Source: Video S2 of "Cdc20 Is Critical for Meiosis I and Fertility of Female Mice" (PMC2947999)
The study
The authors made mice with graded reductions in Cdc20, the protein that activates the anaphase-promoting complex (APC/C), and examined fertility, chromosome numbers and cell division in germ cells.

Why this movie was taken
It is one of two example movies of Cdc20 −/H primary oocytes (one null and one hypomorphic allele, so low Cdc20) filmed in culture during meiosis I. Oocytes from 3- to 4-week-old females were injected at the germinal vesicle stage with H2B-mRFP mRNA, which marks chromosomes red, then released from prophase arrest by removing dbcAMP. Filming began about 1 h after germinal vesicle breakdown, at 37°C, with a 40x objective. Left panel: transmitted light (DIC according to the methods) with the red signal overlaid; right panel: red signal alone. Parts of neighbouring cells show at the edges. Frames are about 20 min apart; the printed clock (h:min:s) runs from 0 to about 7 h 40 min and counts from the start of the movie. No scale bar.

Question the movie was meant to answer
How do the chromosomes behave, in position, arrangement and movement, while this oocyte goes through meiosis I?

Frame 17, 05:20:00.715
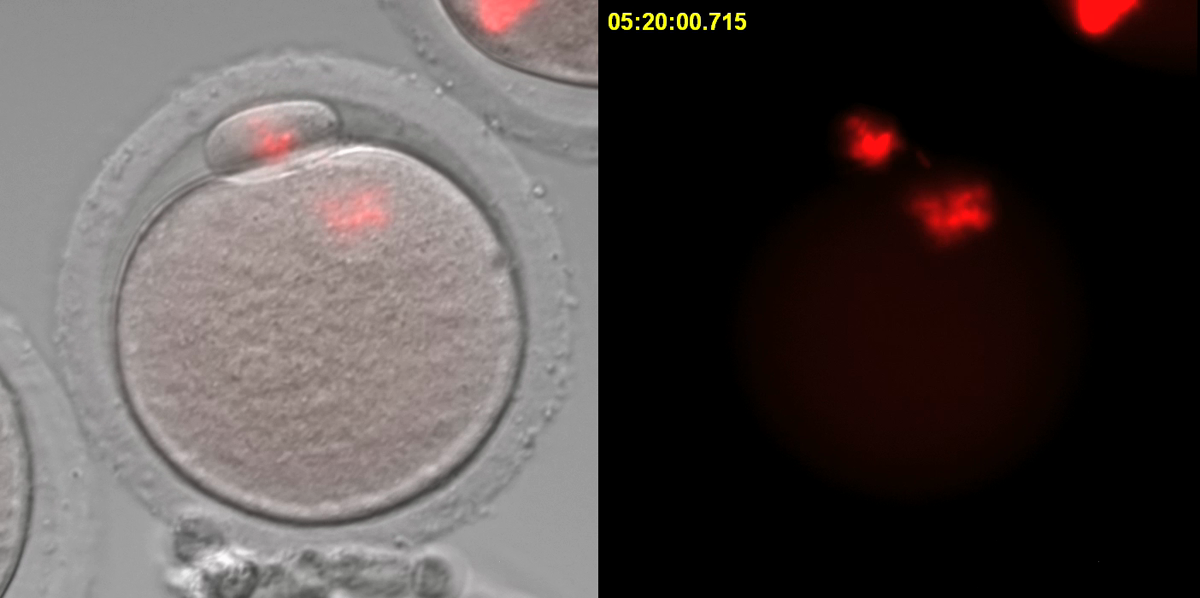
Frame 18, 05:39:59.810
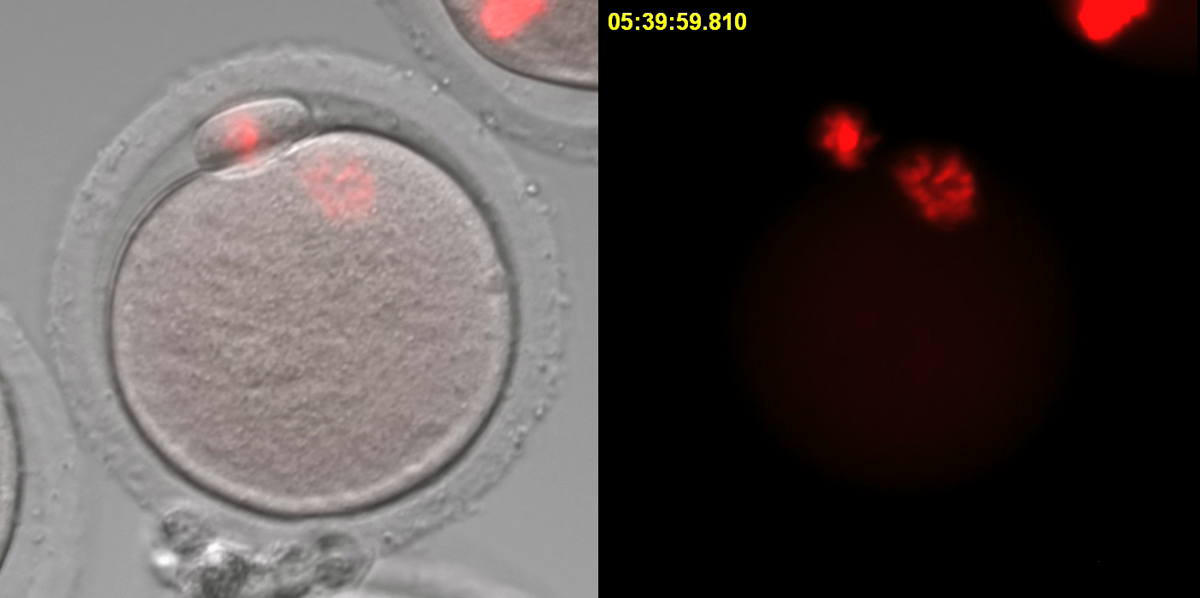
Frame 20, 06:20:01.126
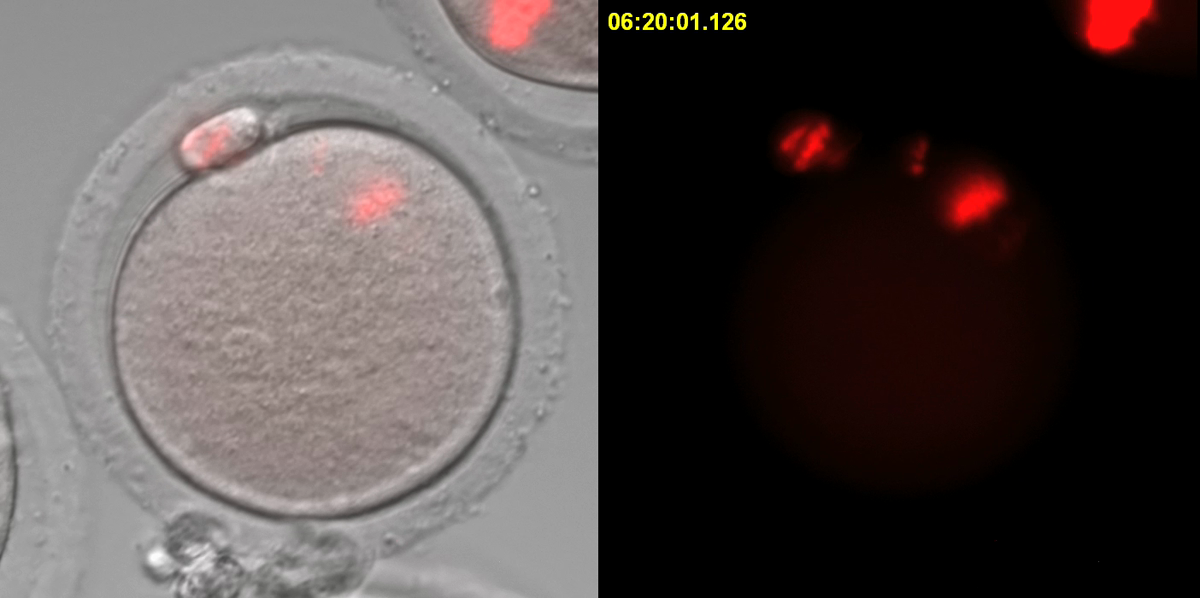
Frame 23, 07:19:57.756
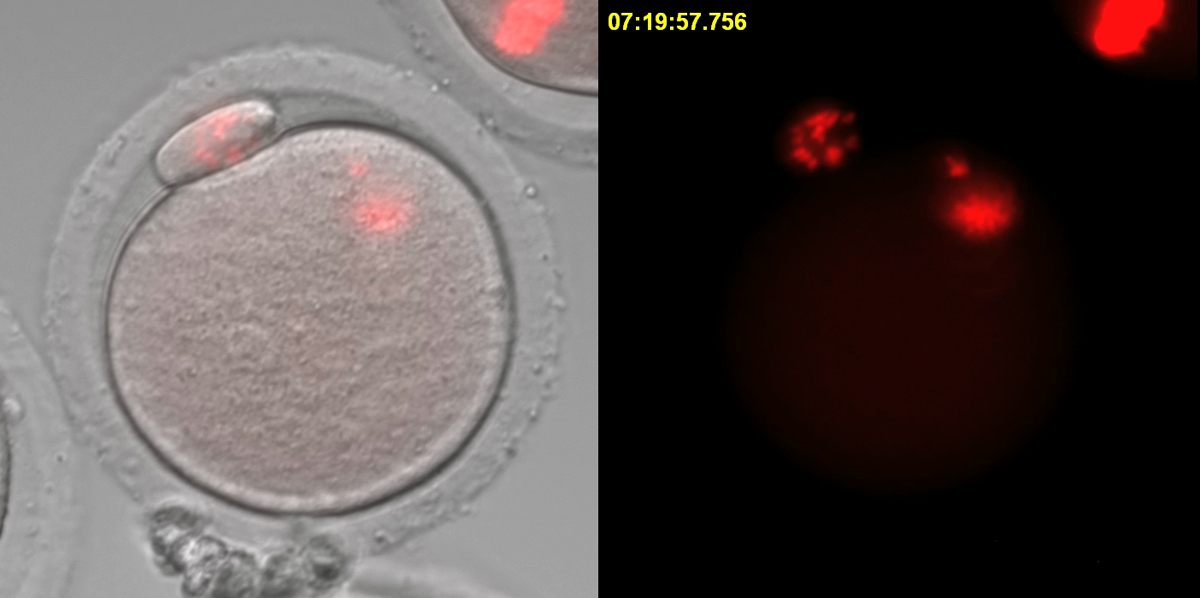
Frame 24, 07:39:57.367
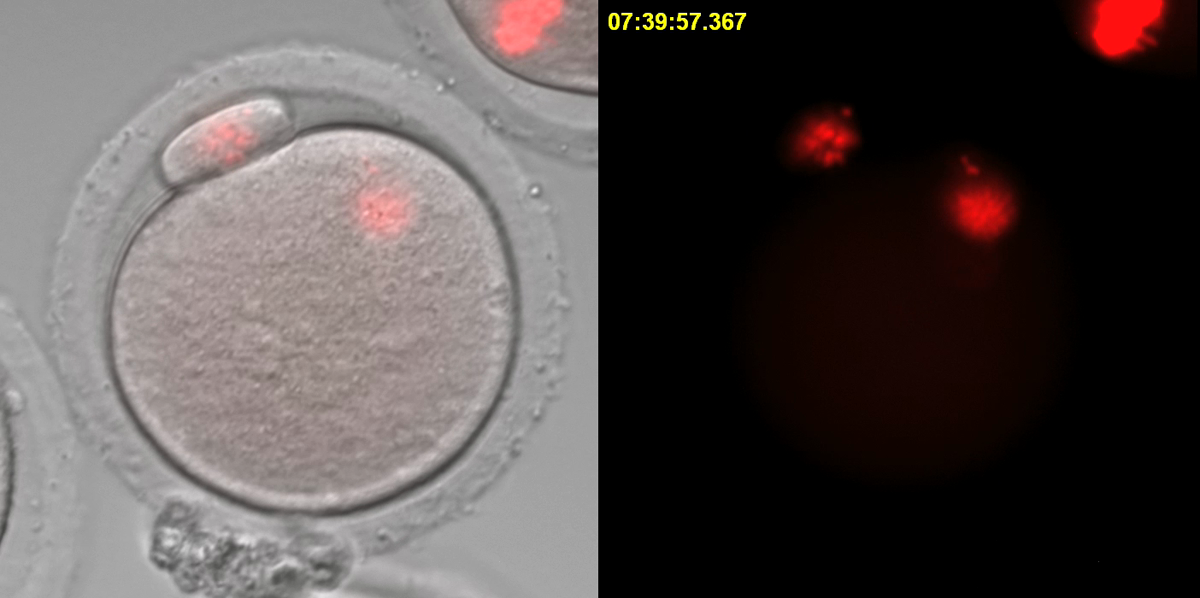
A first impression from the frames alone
The unaligned clump appears where the anaphase I remnant was last seen, then travels along the cortex. Frames: judged by eye against the oocyte centre, the small fragment at 5 h 20 min and the clump at 6 h lie at nearly the same angle and depth, just under the cortex at the division site. In between, at 5 h 40 min, the spread cluster reaches toward that site and could have covered or briefly included the fragment. From 6 h to the end the clump keeps about the same depth while its angular gap to the main group roughly halves. Inference: this strengthens the link to a chromosome that lagged at anaphase I and stayed behind near the midbody, then was slowly drawn toward the spindle by microtubules or cortical actin. The fragment's much lower brightness counts against it, unless defocus hid most of it. Earlier notes stressed a clump held at a spindle pole; a cortical route is a different explanation.

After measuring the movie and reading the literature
Stray chromosomes near the egg's division site
In one low-Cdc20 mouse oocyte, a few chromosomes sat apart from the rest near where the polar body had pinched off and slowly drew closer; the movie cannot show whether they were left behind by the first division or simply lined up late for the second.

The test that would settle this cannot be run: at 5:40, between the last view of the anaphase remnant and the first view of the clump, the spread chromosome group covers the site, in a single-plane movie at 20-minute intervals. What follows concerns one oocyte, with one other movie for comparison and no wild-type movie.

When a mouse oocyte divides, half its chromosomes go to the polar body and the rest re-form a spindle. This low-Cdc20 oocyte trails chromatin at anaphase. Later a clump lies off its second spindle. Is the clump that trailing material?

The geometry is largely there. Streak (5:20) and clump (6:00) are 10.5 px apart, about 2 um, and the angular gap to the main group falls from 22.3 to 10.7 degrees. Depth grows slightly rather than staying fixed. The match weakens to 24-39 px if the site is taken to move with the polar body, texture or cortical dimple, which themselves disagree.

The evidence on identity is mixed. For the link, a random outlier would land this close only 7% of the time, or 25% with a loosely defined site. Against it, the whole clump is 3.5-5 times brighter than the streak, which is as sharp as the clump's pieces. Yet single pieces are only 1.6-2.9 times brighter, and the streak lies within the range of isolated polar body spots, so it could be one part of the clump. In Video S1 the remnant lies within the polar body and the outlying pieces trail from the oocyte's group: 1 of 1 against the link, though there the remnant is as bright as the outliers.

An ordinary route exists. In normal oocytes a few chromosomes move up to 15 um, about the pole distance, after anaphase I, then congress in about 70 minutes. The clump appears in that window at roughly 13 um. It is still unaligned at 7:40, later than normal. Its approach needs no cortical transport: the group moves the same way and the plate changes shape, so turning or tilt would do. Cause and force are untested.

The source paper reports lagging and cites this video, but its live stills stop at polar body extrusion, and I found nothing on the clump. Lagging is also common in juvenile wild-type oocytes. I put late alignment of the oocyte's own set at 55%, a laggard that rejoined the group first at 23%, and direct descent from the streak at 17%. Interest is modest.

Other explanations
1. The frame 17 fragment is all or part of the clump (first reader), about 17%. For: 10.5 px apart, chance 7-25%; its brightness could suit one piece of a two-piece clump; hidden for one frame. Against: cannot by itself be the whole clump at 3.5-5 times less signal while in focus; match weakens to 24-39 px in other reference frames; S1 remnant goes with the polar body (1 of 1).
2. Lagging material rejoined the oocyte group by frame 17, then trailed out again, about 23%. For: frame 15 blob is larger and blurred (sum 18.6k), and a strand joins group and polar body in frame 16. Against: identity lost inside the group; not testable.
3. Artefact, under 5%. The clump lasts six frames, moves smoothly, and has chromosome-like grain.
Separate question, the route: transport along the cortex is not shown. For: displacement in the cell frame is nearly tangential. Against: the group moves the same way (66 to 57 deg), the plate changes shape (aspect 0.57 to 0.81) and the clump deepens, so spindle turning or tilt plus congression would do. Projection could shorten the distance. Actin and microtubules are untested.

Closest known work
Nearest: PMC6680117 (opened), 3D tracking of normal adult mouse oocytes from anaphase I to metaphase II. Same: a few chromosomes up to 15 um out, about the pole distance, then congression. Differs: wild type, done in 70 +/- 20 min, no anaphase I remnant in the passages read. Left as new: one low-Cdc20 oocyte with chromosomes still off the plate at 7:40, on the side of an anaphase I remnant.
- PMC13192740 (opened, preprint): 92.2% of oocytes from 3-week-old mice lag in anaphase I. Same: age range, lagging. Differs: wild-type Cdc20; MII fate of a laggard not found in the passages read.
- PMC11442388 (opened): single chromatids are not delayed near the pole in prometaphase II. Same: stage. Differs: genotype, drugs.
- PMC4507009 (opened): chromosome tracking in aged MI oocytes; not this route.
- PMC3220673 (opened): checkpoint strength; not this event.
- PMC2947999: source paper.

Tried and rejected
- My own first reading, that the streak is too dim to be a chromosome: withdrawn after a check (3.3k lies within 2.1-8.2k for isolated polar body spots; the faintest spot varies 1.1-3.6k with centring).
- Defocus as the reason for the streak's dimness: not supported by its 7.5 px width.
- Cell-fixed frame from cytoplasm texture: correlations 0.06-0.29, too weak.
- Signal conservation in the group, frames 18-19 (328k, 327k): no drop seen, which does not favour the clump leaving the group; saturation, threshold and focus make it weak.
- Plate orientation as proof of a pole position: 6-40 deg scatter.
- Faint cloud beyond the plate, frames 20-24: haze or defocused chromosomes; not used.
- Searches 19, 20, 22-25, 30, 31 (titles and abstracts only): no paper found that follows a laggard from the midbody region into the MII spindle.

